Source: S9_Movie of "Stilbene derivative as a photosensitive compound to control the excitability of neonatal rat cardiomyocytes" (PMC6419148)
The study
The authors culture confluent layers of neonatal rat ventricular cardiomyocytes and test how c-TAB, a light-sensitive stilbene compound with trans and cis forms, acts on their electrical excitability, using optical mapping of the layers and patch clamp of single cells.

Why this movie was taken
It belongs to the set (S5 to S11) on the cis form, which was made by UV-irradiating c-TAB before adding it to the layer at 50 µM. The set includes layers recorded without the compound, with it, with UV light on the layer, and after washing. The file carries no label, so which of these conditions this one shows is unsure. The cells are loaded with the calcium dye Fluo-4 (shown in grey, brighter when calcium rises), used to follow excitation. It is a single low-magnification view through a macro-view microscope. The methods give 50 frames per second for acquisition; the movie's playback timing and scale are not stated, and many frames are duplicates.

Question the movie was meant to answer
Is there any calcium activity in the layer under this condition, and if so where does it appear and how does it change over time?

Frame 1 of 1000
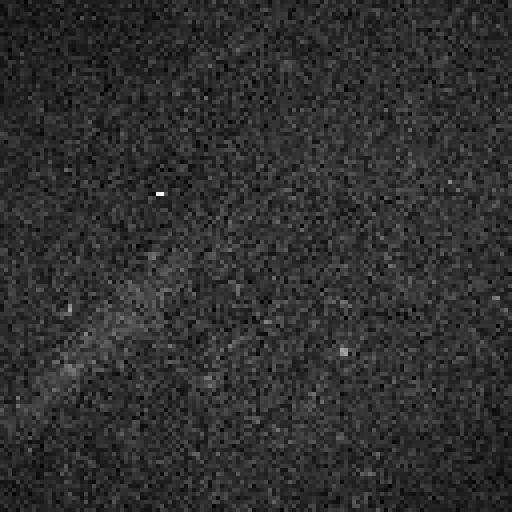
The layer is a sheet of neonatal rat ventricular cardiomyocytes coupled by gap junctions, so that normally an action potential in one group of cells depolarises its neighbours and excitation spreads as a wave. In each cell, sodium channels drive the upstroke, and L-type channels then admit calcium that triggers further release from the sarcoplasmic reticulum. Fluo-4 reports that calcium rise, which follows the voltage and fades as SERCA and the sodium-calcium exchanger clear the ion. The experiment asks whether cis c-TAB changes this excitability, probably by acting on the membrane channels that start and carry the impulse. This recording could be a control, a treated layer or a washed one, so its condition cannot be assumed.

Now most of the layer sits at low, fairly even Fluo-4 signal, consistent with cells at diastolic calcium. One faint, broad oblique band near an edge of the field is slightly brighter. It may be a calcium wavefront crossing the cells, or simply a strip that is thicker or holds more dye; one frame cannot separate these. A front should move and leave recovering cells behind it, whereas a structural difference should stay put. The isolated sharp points are too small to count as tissue excitation and may be detector artefacts.

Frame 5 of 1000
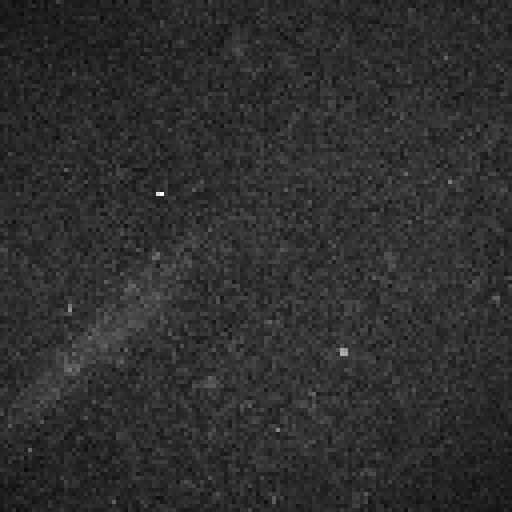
The layer shows no sign of excitation over this interval: most cells keep the same low Fluo-4 signal, so calcium probably stays near its diastolic level, with no visible group of cells starting a transient. The oblique band keeps its position and orientation. It looks a little sharper, but the grain across the whole field also drops, so this need not mean more calcium in those cells.

A travelling front would have recruited the cells ahead of the band. Untreated neonatal rat monolayers have conducted at about 24 cm/s (PMC3596330), fast enough to carry a front millimetres in a few acquired frames, yet in a beating layer of this same study a front took several tens of file frames to cross the field. Over four frames such a front would have advanced only modestly, so the stationary band leans toward a strip of thicker or more dye-loaded tissue without ruling out a slow or blocked front. So short a quiet spell could also be the pause between beats, so it does not show that excitability is lost.

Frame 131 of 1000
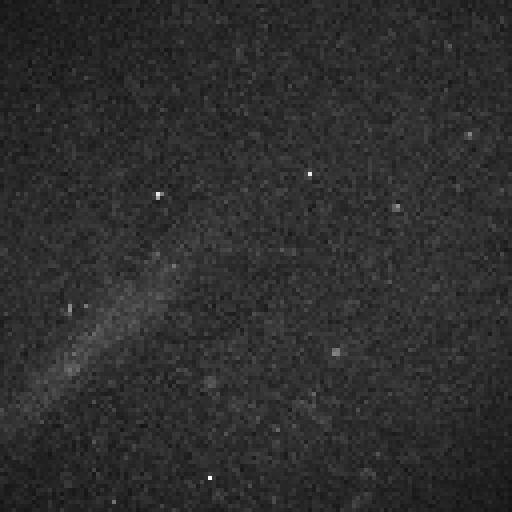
The layer still shows no calcium transient: Fluo-4 signal stays low and even across the sheet, and no group of cells brightens and recruits its neighbours. The oblique band keeps its place, angle and strength over this longer stretch, which makes a slow or blocked wavefront very unlikely. Even a poorly conducting front should have crept forward, and the cells of a blocked one should have dimmed as SERCA and the exchanger cleared calcium. The band is probably a strip of thicker or more dye-loaded tissue.

The cells are therefore quiescent at the moments seen, as expected if cis c-TAB has suppressed excitation, but also if an untreated layer is simply not paced or firing spontaneously. A brief beat between these moments could have been missed, so the quiet does not yet prove block. The sharp points that switch on and off never spread to neighbouring cells, so they are probably detector noise rather than local calcium release.

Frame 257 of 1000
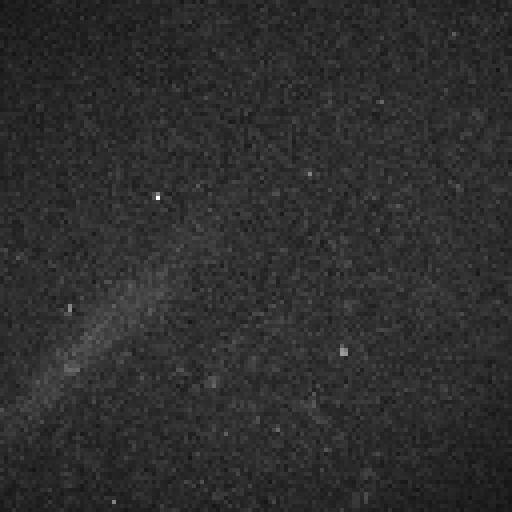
The layer stays at rest through this interval: its cells keep a low, even Fluo-4 signal, with no detectable coordinated calcium rise and no wave leaving any region. The oblique strip does not travel and loses very little strength, which further supports a fixed source over a wave.

The quiet still carries limited weight. In two beating layers of this study each calcium transient fades over roughly a hundred file frames, but successive beats are about 330 to 590 frames apart, so a layer beating that slowly could have been silent until now. No group of cells appears to be firing and failing to recruit neighbours, so the likelier state is absence of initiation here. Channel block by cis c-TAB would explain that, but so would an unpaced layer or a long pause between spontaneous beats.

Several sharp points flicker at fixed places without spreading, as detector noise would. One slightly larger spot reappears a little displaced; an isolated cell's calcium release is possible there, but unproven.

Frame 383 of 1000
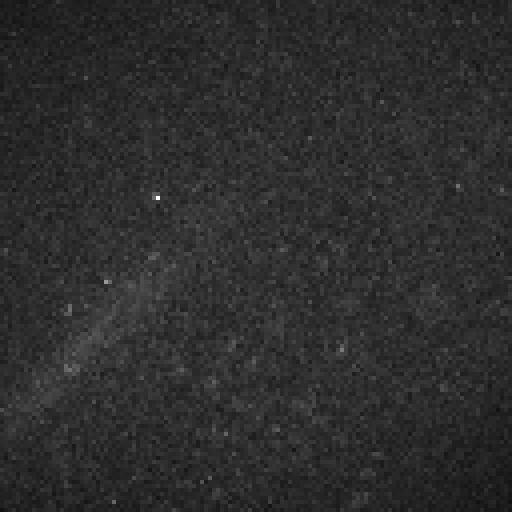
The layer remains silent as far as Fluo-4 can show: no region of cells brightens together and no wave crosses the sheet. The oblique strip holds its place but loses about 15% of its excess over the neighbouring tissue, gradually and without a moving edge. The sheet on its outer side stays nearly steady, so this is not general bleaching; slowly falling calcium in those cells, or a change in something lying out of the plane of the layer, could do it.

The one candidate for cellular activity is the small spot beyond the strip noted earlier. It broadens and persists, fades to almost nothing, then brightens briefly as a narrower point and fades again, always at about the same site. Because it spans several neighbouring pixels and changes shape, it fits a lone noisy pixel poorly. One or a few cells may be releasing calcium from the sarcoplasmic reticulum, which in other cardiomyocytes can occur without an action potential, but loose debris or an unstable detector patch could look similar.

Whatever its source, it recruits no neighbours. A few coupled cells are often too small a source to excite the resting sheet, so this failure alone does not show that cis c-TAB blocked excitability.

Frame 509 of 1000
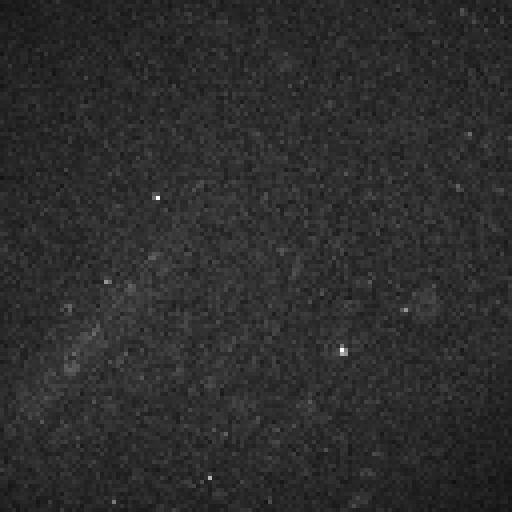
The layer as a whole stays quiescent, with no coordinated Fluo-4 rise in the sheet, but the small site beyond the strip becomes active again. It is lost in the background for a while, returns as a compact spot, weakens and changes shape, and ends brighter than before, shifted by about a pixel. This repetition fits one or a few cells releasing stored calcium again after SERCA refills the sarcoplasmic reticulum. The small shift could mean release from a different part of the cell, but a loosely attached cell or particle rocking in place would explain it just as well. Neighbouring cells never join in.

The strip keeps dimming in place, losing more than a quarter of its remaining excess, while the tissue just inside it, toward the centre, gains a little signal. Bleaching or dye loss would not raise a neighbour, so slow redistribution is likelier: a very slow calcium shift between groups of cells, or out-of-focus dye or reflected light moving over the layer. A faint rounded patch farther beyond the site grows clearer and may be creeping slightly.

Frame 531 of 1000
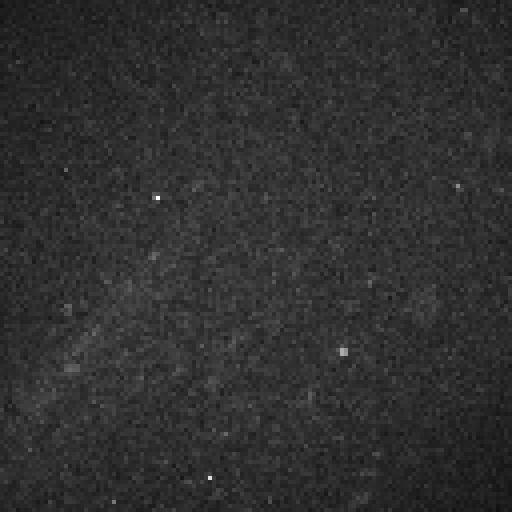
Most of the sheet begins to brighten together at the end of this interval. Fluo-4 signal holds flat until about frame 525, then climbs, and by 531 the whole field averages about 6% above its earlier level, most strongly through the centre and toward the edge where the strip begins. There is no leading edge and no starting site. A conducted beat should start somewhere and recruit neighbours in turn, so this would need a trigger reaching the whole sheet at once, or very fast conduction; a change in the light reaching the layer would also look like this.

The small site beyond the strip does the opposite: it dims before the sheet rises and settles into a weaker but still visible spot. If this is a cell, SERCA and the exchanger may be clearing calcium there, though a dye-filled particle or unstable pixels would look much the same. It therefore does not seem to start the general rise. The strip and the faint rounded patch keep their places over so short an interval, which says little about what they are.

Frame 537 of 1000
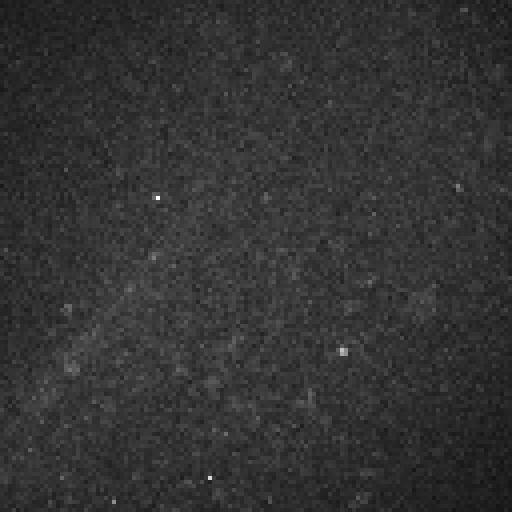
The sheet brightens as a whole: the field average reaches about 14% above its resting Fluo-4 level, up from about 6% at the start of this interval. The rise is strongest through the centre and in the corner near the strip's outer end, and nearly absent in the corner beyond the rounded patch. It keeps the same pattern while it grows, with no moving edge. If it is calcium, the cells are being excited almost simultaneously, since a front like those in this study's beating layers would have lit only part of the field by now.

The texture weighs against an ordinary transient. In those beating layers active tissue breaks into many bright cell-sized grains, whereas here the glow stays smooth. A weak rise from out-of-focus cells, light scattered from tissue active outside the view, or a surge of illumination could each do this.

The small site beyond the strip hardly changes and does not join the rise.

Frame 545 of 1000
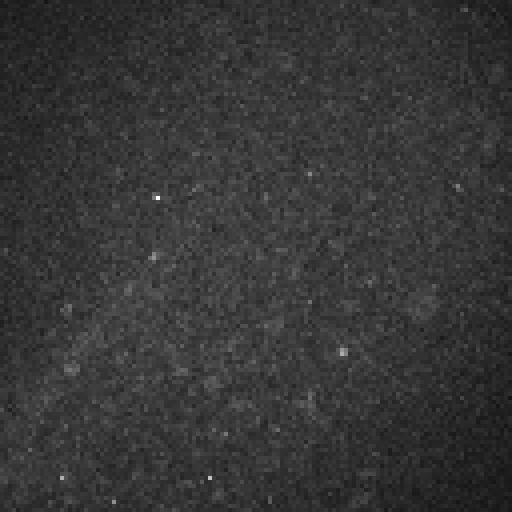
The diffuse rise is now close to its height: Fluo-4 signal across the sheet averages about 21% above rest and the climb is slowing. Nearly every part of the field reached half of its own rise within about two frames of the others, with no consistent direction. In a beating layer of this study excitation needed some sixty frames to spread over most of the field, so this is not a conducted wave of that speed. It would take a common trigger, or faster conduction, to make it a beat.

The evidence is mixed. The glow stays smooth rather than breaking into bright cells, and small fixed marks in the layer brighten roughly in step with it, as stronger exciting light would make them do. The oblique strip, however, gains no more than the tissue beside it, so if its signal comes from dye in the layer, a simple increase in exciting light does not fit well. A weak, shared calcium rise remains possible.

The small site beyond the strip dims slightly while the sheet brightens, so its changes are independent.

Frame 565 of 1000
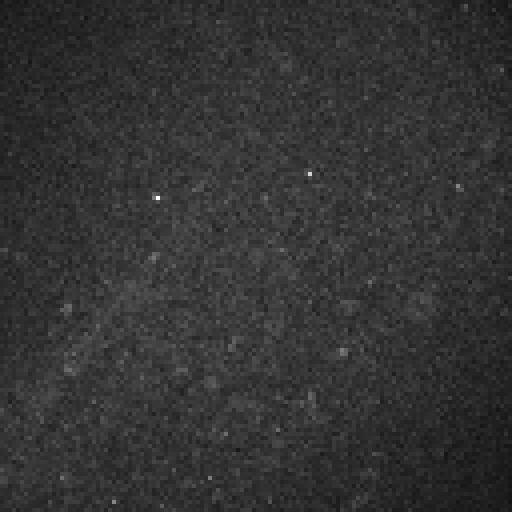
The sheet passes its peak early in this interval, at about frame 547 and 22% above rest, then turns down together; by the end Fluo-4 signal is still about 14% above rest. The turn is as synchronous as the rise, with no recovering region trailing behind a front. A quick climb followed by a slower fall is the shape of a calcium transient, with SERCA and the sodium-calcium exchanger clearing the ion. Here the climb took about 16 frames, against 10 to 12 at single places in a beating layer of this study, so the time course is close to a real beat but a little slower.

Shape alone does not settle it, because a brief change in illumination smoothed over successive frames could follow a similar course, and the glow still lacks bright individual cells.

The small site beyond the strip goes on fading through both the peak and the decline, so it follows its own course. A single-pixel point that switches on abruptly, without recruiting neighbours, fits detector noise.

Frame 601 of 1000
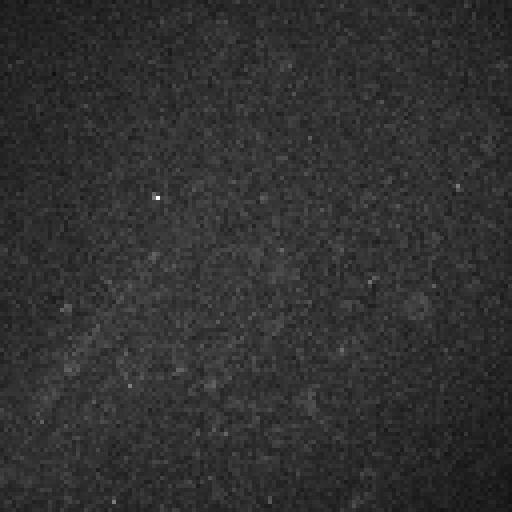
The sheet keeps falling back toward rest, from about 14% to about 8% above its earlier Fluo-4 level, and the fall slows as it goes. The signal reaches half of its peak rise about 34 frames after the peak, close to the roughly 20 to 30 frames seen at places in a beating layer of this study, but it then lingers. Calcium clearance by SERCA and the exchanger slows in this way, and slow clearance would fit stressed or drug-affected cells, though that is a guess and a light that fades gradually would leave the same tail. The decline has no moving edge.

The strip loses more of its excess while the tissue toward the centre stays relatively bright, so the pattern does not simply return to what it was before the rise.

The small site beyond the strip fades to a faint point, which weakens the idea of sustained high calcium in a damaged cell. One sharp point beside the strip brightens and fades without recruiting its neighbours, as an unstable detector pixel would.

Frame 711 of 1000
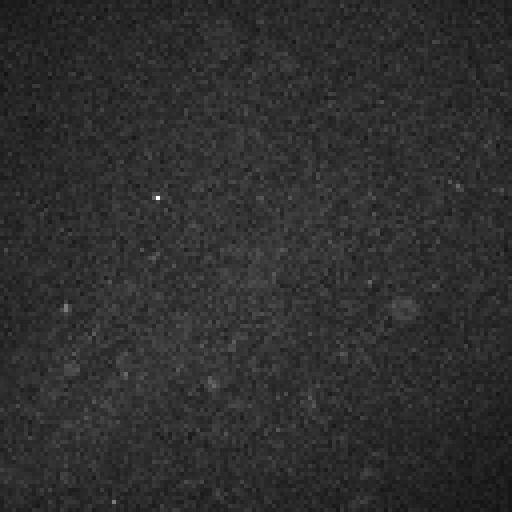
The sheet settles toward rest without a second diffuse rise, which one more beat would have needed: Fluo-4 signal drifts from about 8% to about 3% above its earlier level. The tail is uneven. The strip almost vanishes in place, while a broader band parallel to it and nearer the centre, about a tenth of the field's width away, becomes the brighter one. The signal between them does not sweep across, so one band seems to fade as the other emerges; slow calcium shifts in groups of cells, or out-of-focus dye or reflected light, could do this.

Small local events continue. A compact site between the strip and the rounded patch, probably the one followed earlier, flares quickly and then fades more slowly. That shape fits release from the sarcoplasmic reticulum followed by clearance by SERCA and the exchanger. As it fades, a second site nearer the strip brightens and dims in turn. The tissue between them stays at rest, so these look like independent releases in isolated, perhaps stressed or poorly coupled cells, rather than conduction; bright particles or unstable pixels remain possible.

The rounded patch is a faint ring that creeps toward the strip while nearby points stay put, probably a detached cell or particle drifting above the layer.

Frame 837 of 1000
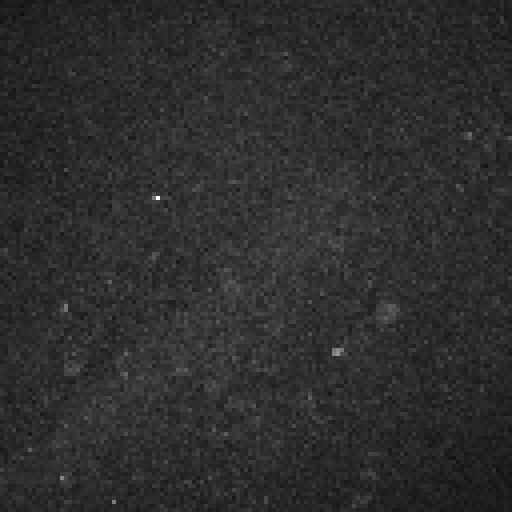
The sheet still conducts nothing: Fluo-4 shows no group of cells rising together and no front crossing the layer. The one clear event is again at the compact site between the original strip and the rounded object. It is faint at first, brightens abruptly, stays bright, dims partly, narrows to a sharper point and then widens again, without recruiting neighbours. That is not a single rise and slower decay. Repeated release from an overloaded sarcoplasmic reticulum in one or a few cells could do this, but a particle rocking in place fits the shape changes at least as well.

The original strip's place goes on darkening until it is little brighter than the sheet on its outer side, while the broader parallel band toward the centre persists and extends farther from the field's edge. The bright band is therefore not the old strip recovering. Fixed marks in the layer do not shift, so the tissue has not moved; a slow change in resting calcium is possible, but so is out-of-focus dye or light moving over it.

The rounded object keeps creeping the same way at about the same size, as a detached cell or particle above the layer would. The absence of spread fits suppressed excitability, but equally an unpaced layer.

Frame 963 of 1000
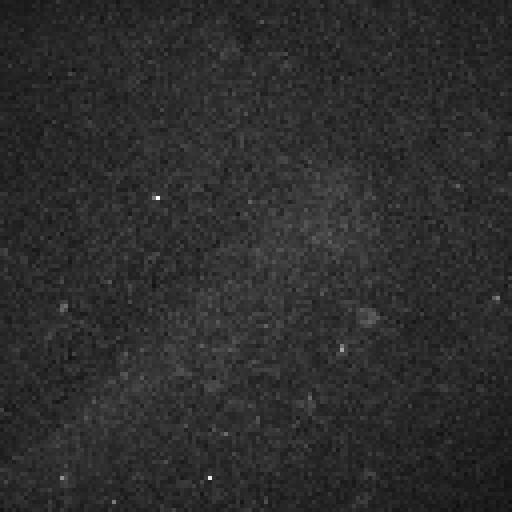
The sheet still shows no front and no coordinated transient. The inner band goes on changing slowly: Fluo-4 signal at its end farthest from the field's edge builds by a few percent into a broad, soft-edged patch, while the place of the original strip darkens below its surroundings. Opposite changes in neighbouring regions fit a uniform change in illumination poorly. A slow rise in resting calcium in one group of cells with a fall in another is possible, but so is blurred, dye-loaded material or reflected light shifting over them. The change is far too slow for a conducted impulse.

The compact site fades quickly, disappears into the background for most of the interval, then returns as a narrow point about a pixel away. Repeated release in a lone cell remains possible, though a rocking particle explains the displacement more simply. The rounded object keeps creeping toward the band at about the same size, covering about 4% of the field's width, as a detached cell or particle would. Neither excites its neighbours.

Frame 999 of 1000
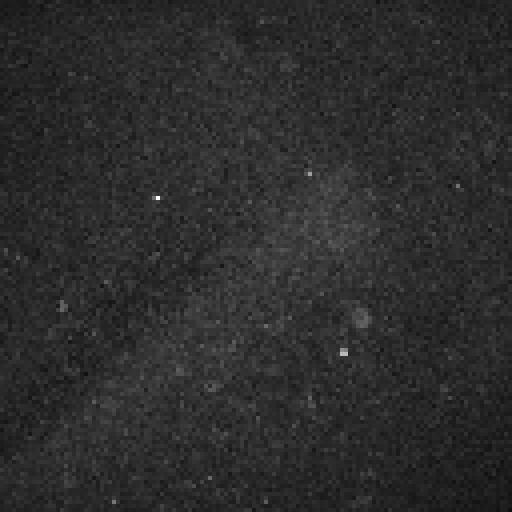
The sheet ends at rest: no group of cells rises together in Fluo-4 and no front crosses it. The soft patch at the far end of the inner band gains almost nothing more, while the original strip's place stays darker than its surroundings. Slow shifts in resting calcium could do this, as could blurred dye-loaded material, but neither band is a conducted transient.

The compact site dims, then recovers to a brighter, broader spot shifted by about a pixel. Another release from a refilled sarcoplasmic reticulum is possible, though a rocking particle still explains the shift better. The rounded object creeps on toward the band. A single-pixel point beside the patch flares and fades without recruiting neighbours, as detector noise would.

Across the movie, no propagated excitation is visible. The one event shared by the sheet is the diffuse rise from about frame 527 to a peak near 547, with a slow fall, almost simultaneous everywhere and without bright individual cells. It may be a weak, synchronous calcium rise or a change in light. The lack of waves fits suppression by cis c-TAB, but without knowing the condition or whether the layer was paced, it cannot separate block from lack of a trigger.

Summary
Neonatal cardiomyocytes pass action potentials through gap junctions. L-type calcium entry triggers sarcoplasmic release, which Fluo-4 reports, and SERCA and the exchanger then clear the calcium. No conducted wave crossed this layer. Elapsed time is uncertain because of duplicates, so I give frame numbers.

The sheet was quiet to about 525. Its signal then rose almost everywhere within about two frames, peaked near 547 at 22% above rest, fell halfway by 581 and was about 3% above rest by 711. It did not recur. The rise had no front or origin and stayed smooth, whereas active tissue in the study's beating layers breaks into bright cell-sized grains.

An oblique strip held its place from 1, dimmed slowly before and after this rise, and was nearly gone by 711. A broader parallel band, about a tenth of the field nearer the centre, replaced it and strengthened to 999, when the old place was darker than its surroundings. Fixed landmarks did not move.

A compact site brightened and dimmed repeatedly (bright at 1, 509 and 999; faint at 601 and 711) without recruiting neighbours or following the general rise. A rounded object crept toward the strip's side of the field (537 to 999).

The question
Partly answered. No conducted calcium wave appears at any time. One field-wide event does, from about 527. Its quick climb and slower fall resemble a transient: about 16 frames up and 34 to half decay, against roughly 10 to 12 and 20 to 30 at single places in a beating layer. Its synchrony, smoothness and the matching brightening of fixed marks equally fit a change in illumination or scattered light. The strip gained no more than its surroundings, which a simple increase in exciting light does not explain if the strip is dye in the layer. The movie therefore shows either one weak, nearly simultaneous calcium rise or none. Without the condition and pacing record, the quiet cannot be attributed to cis c-TAB. With the related azoTAB, the trans form suppressed spontaneous activity and conduction while the cis form had no detectable effect (PMC4807758), so suppression by a cis form should not be assumed.

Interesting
First, the synchronous rise could be a weak beat set off across the layer at once, light scattered from tissue active out of view, or a light change. Confidence is high that it occurred, low for each cause. The lamp and stimulus record, an empty-dish control and simultaneous voltage dye would separate these.

Second, the strip's replacement by an inner band could reflect very slow shifts of resting calcium, or out-of-focus dye or reflected light. Confidence is high that the pattern changed, low that it is calcium. Refocusing and a calcium-insensitive dye would test this.

Third, the compact site could be repeated release in one calcium-overloaded cell too small a source to excite the sheet. Confidence is low, since a rocking particle or unstable pixels fit too. Higher magnification, caffeine and ryanodine-receptor block would distinguish them.

Fourth, the rounded object is probably a detached cell or particle; confidence is high that it drifts, low that it is a cell. Cell loss could signal toxicity from the compound or UV. A viability dye and detachment counts across conditions would test this.

